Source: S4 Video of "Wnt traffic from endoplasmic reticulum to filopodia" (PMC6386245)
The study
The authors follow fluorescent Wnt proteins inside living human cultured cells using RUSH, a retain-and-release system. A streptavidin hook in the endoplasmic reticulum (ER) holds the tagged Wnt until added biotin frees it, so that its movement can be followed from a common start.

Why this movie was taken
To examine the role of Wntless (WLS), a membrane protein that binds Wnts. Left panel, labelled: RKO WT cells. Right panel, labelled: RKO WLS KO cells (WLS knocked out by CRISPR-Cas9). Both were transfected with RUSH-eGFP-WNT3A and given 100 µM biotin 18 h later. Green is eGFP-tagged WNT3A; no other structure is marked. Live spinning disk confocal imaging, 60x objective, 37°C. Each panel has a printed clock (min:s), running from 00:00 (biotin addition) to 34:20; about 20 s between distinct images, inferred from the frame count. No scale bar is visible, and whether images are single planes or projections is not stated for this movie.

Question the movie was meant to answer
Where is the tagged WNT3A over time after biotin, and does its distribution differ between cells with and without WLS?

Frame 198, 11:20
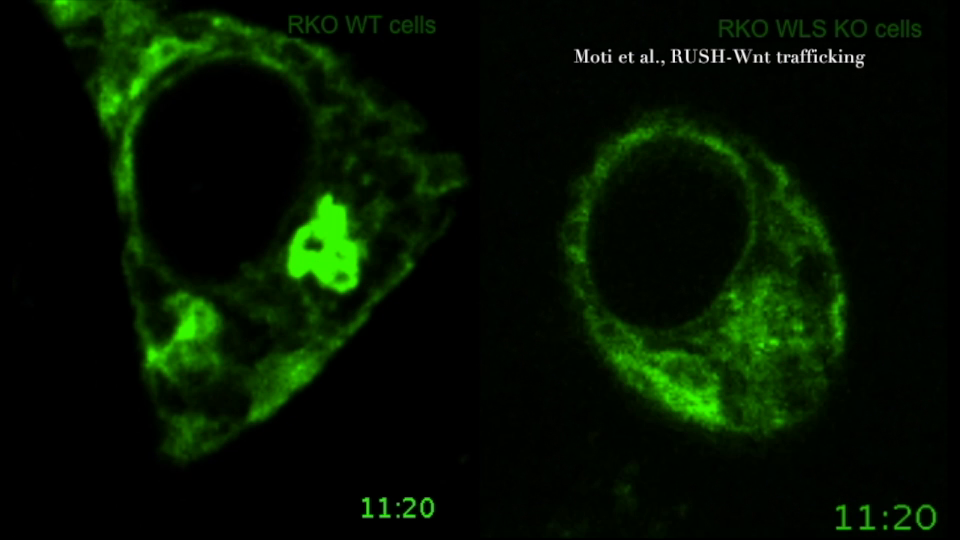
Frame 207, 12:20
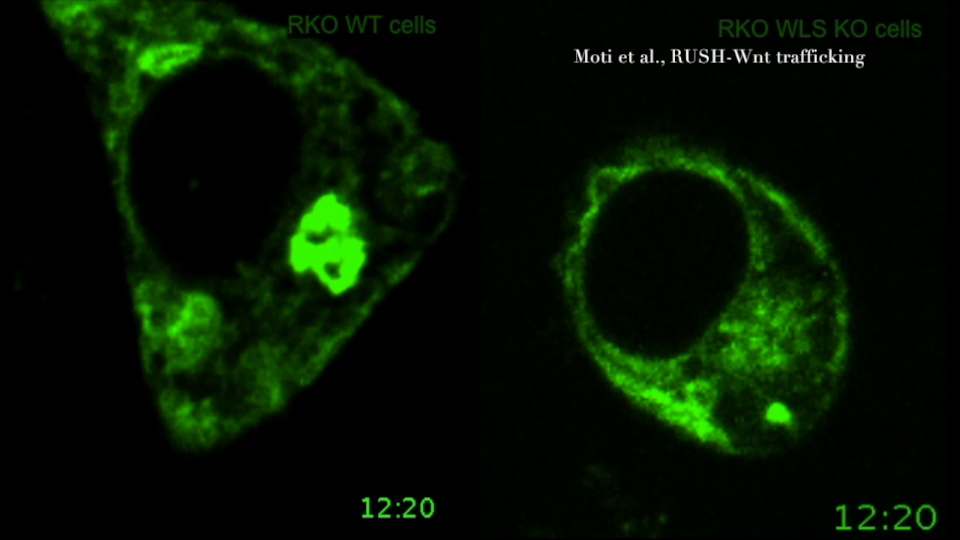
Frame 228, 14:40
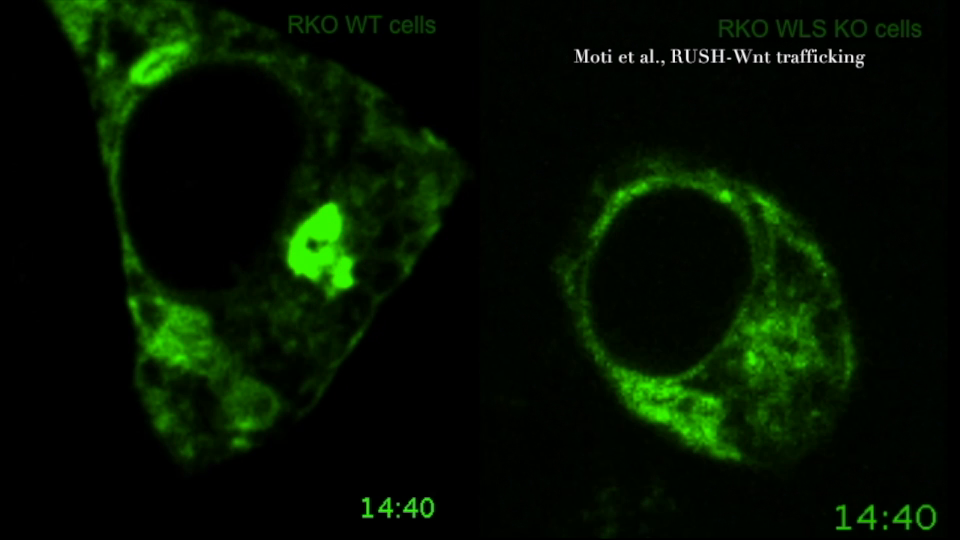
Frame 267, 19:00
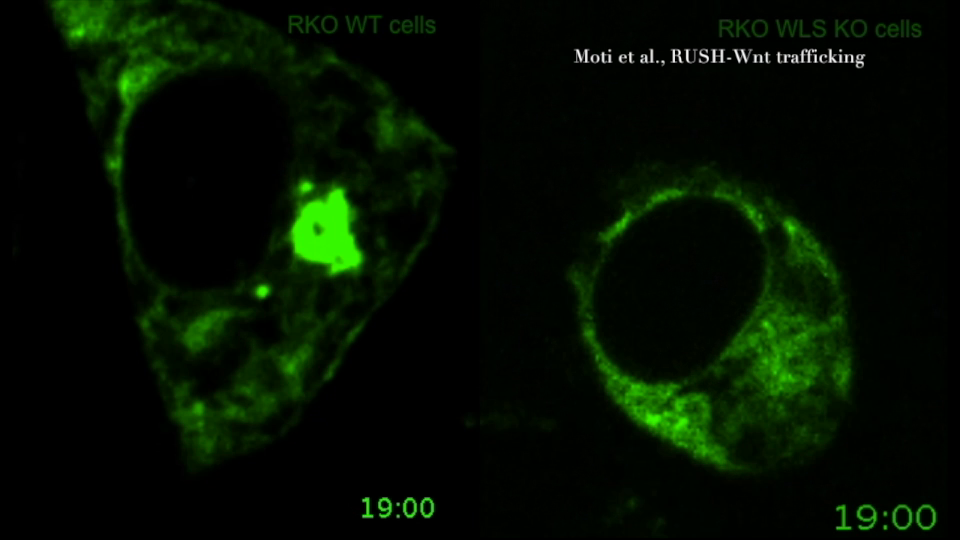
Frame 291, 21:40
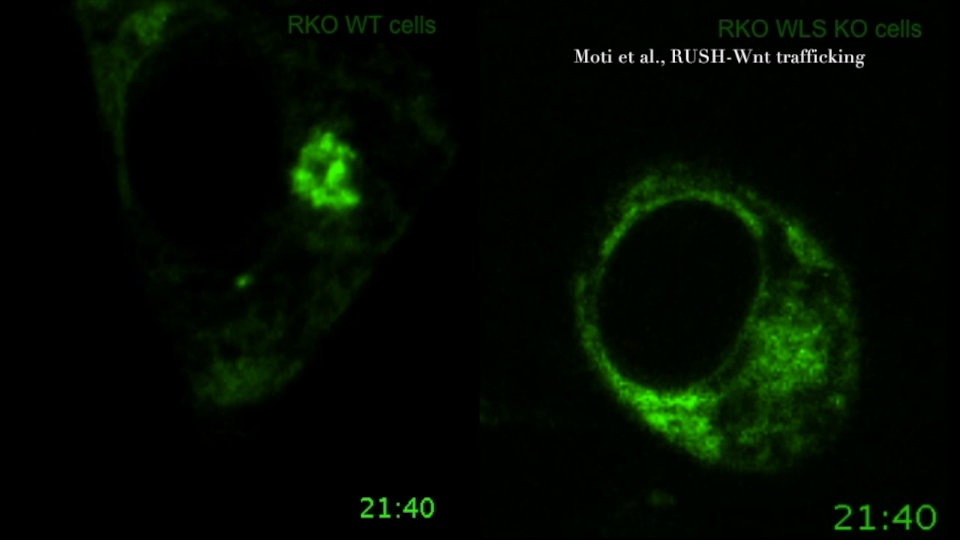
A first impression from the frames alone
The knockout has a diffuse WNT3A patch beside the nucleus that persists and gains contrast as other ER dims. Seen: the patch is broad and grainy by about 11:00, a meshwork with dark pockets around 13:40–17:20, looser near 26:00, and by about 30:20 nearly as bright as the layered ER. It lies where a Golgi could be expected. Inference: it may be ER packed around the centrosome, WNT3A stalled at clustered exit sites or intermediates, or slow WLS-independent entry to the Golgi. The last two would mean the block without WLS is partial, or acts after WNT3A gathers at exit sites.

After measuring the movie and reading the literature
Faint Wnt cluster beside nucleus without its carrier
In one human cell lacking Wntless, the carrier thought essential for Wnt to leave the ER, a modest diffuse patch of released WNT3A appeared beside the nucleus within about five minutes of biotin, as the Golgi was filling in the normal cell, but the movie cannot show whether the patch is Golgi, exit sites or simply crowded ER, and two other such cells did not clearly repeat the rise.

What would decide the matter is missing: no organelle marker and no unreleased knockout cell. A patch is seen; its nature is untested.

Wntless is held to be the essential carrier that takes acylated Wnt out of the ER. Without it, freed WNT3A should gather nowhere. In 1 of 1 knockout cells in this movie it does gather, modestly, beside the nucleus. Averaged images show no patch at 1.7 min and a clear one from 6 min. Its ratio to flanking cytoplasm is about 1.1 for three minutes, 2.3 at 5-7 min and 2.6 at 14-22 min, so it starts before the reader's 11 min. Of 36 windows round the nucleus this one rises most, 2.3-fold against a median of 1.1; the same test finds the rescued Golgi at 3.7-fold. Afterwards the patch holds its brightness while the nuclear rim and peripheral ER fade; its gain on the layered ER is small and temporary, 0.6 to 0.88 and back.

Cargo collecting at the Golgi-side hub is my slight favourite, 45%. The onset coincides with Golgi filling in the wild-type and rescued cells, and a PORCN-inhibited HeLa cell forms no new patch.

Several results go against it. In S5, one of two knockout cells has a compact patch by eye that later vanishes, but its rise, 1.26-fold, is no larger than on its opposite side, and the second cell shows none there. So the rise is established in one of three knockout cells. The patch is diffuse and never becomes a ribbon; its texture changes like peripheral ER, not like layered ER. A neighbour's out-of-focus puncta fade during the onset, so a slight focus shift onto ER packed around the centrosome could mimic arrival. Constant nuclear radius argues against that without excluding it. I give this rival 43%.

The paper states that Wnt cannot exit the ER without WLS. Its Fig 3d prints this cell with the patch at 25 and 35 min, uncommented. Fig 3e, four cells, shows the Golgi-box signal falling: against absolute accumulation on average, though whole-cell fading, about half here, could hide relative enrichment. The nearest opened paper proposes that unsecreted fly Wingless reaches the Golgi and is retrieved. What is left is an unremarked patch with Golgi-like timing in one human knockout cell. A Golgi/ERGIC and an ER-membrane marker, with and without biotin, would settle it.

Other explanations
1. Tubular ER packed around the centrosome, becoming apparent as ER remodels or focus shifts in the first 5 min: about 43%, almost level. For: grainy, periphery-like texture; early puncta disperse and the neighbour's puncta fade in the same minutes; weak or stable juxtanuclear gradients in S5 cell B and the ETC-159 cell; weak repetition. Against: near-constant nuclear radius, no correlation with radius or sharpness; timing equals Golgi filling.
2. Uneven fading: about 8%. Fits the flat absolute signal after 11 min, not the 72 -> 93 rise at 3-7 min.
3. Quality-control/ERAD compartment: about 3%; no marker, rapid onset.
4. Display scaling, saturation, repeated frames, ROI chasing or sector choice: about 1% for the main cell; sector choice is not excluded for the S5 rise.

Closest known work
Nearest: PMC4757895 (opened by keyword). Drosophila Wls dysfunction; proposes that unsecreted Wingless transiently accumulates in the Golgi and is retrieved to the ER by a KKVY motif/COPI. Same: the block need not be a static ER hold. Differs: fly tissue, Golgi colocalization reported for vps35 depletion, no synchronized release. Left as new: an unremarked post-release juxtanuclear patch, with Golgi-like timing, in 1 WLS KO human cell, compartment unknown.
PMC6386245 (source, opened): same cell, concludes complete ER block.
PMC10112924 (review, opened by keyword): Evi/Wls-independent Wnt secretion exists in vertebrates, mechanism unexplored.
PMC13434646 (opened by keyword): WLS knockout causes Wnt ER retention; no patch in passages read.
PMC2991357 (opened by keyword): yeast CPY* retained by COPII exit and retrieval; a precedent.
PMC5813261 (opened by keyword): Evi KO cells; no Wnt patch found.
PMC2703784 (opened, keywords gave no match): Wnt ER retention by Oto, abstract only.

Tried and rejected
Repetition in S5 as a rise: withdrawn after the sector-choice control. Brightest-spot ROI before 4 min chases puncta or layered ER; fixed sectors used instead. Whole-shell maximum in the KO cell is the layered ER. S5 peak tracking picked cell contacts in cell A and the script crashed on the rescue cell; replaced by angular kymographs. First ETC-159 tracking failed; redone by dark-region segmentation. WT fixed box loses the Golgi after about 18 min; later values dropped. First nuclear masks failed late. Texture decorrelation may partly reflect noise.

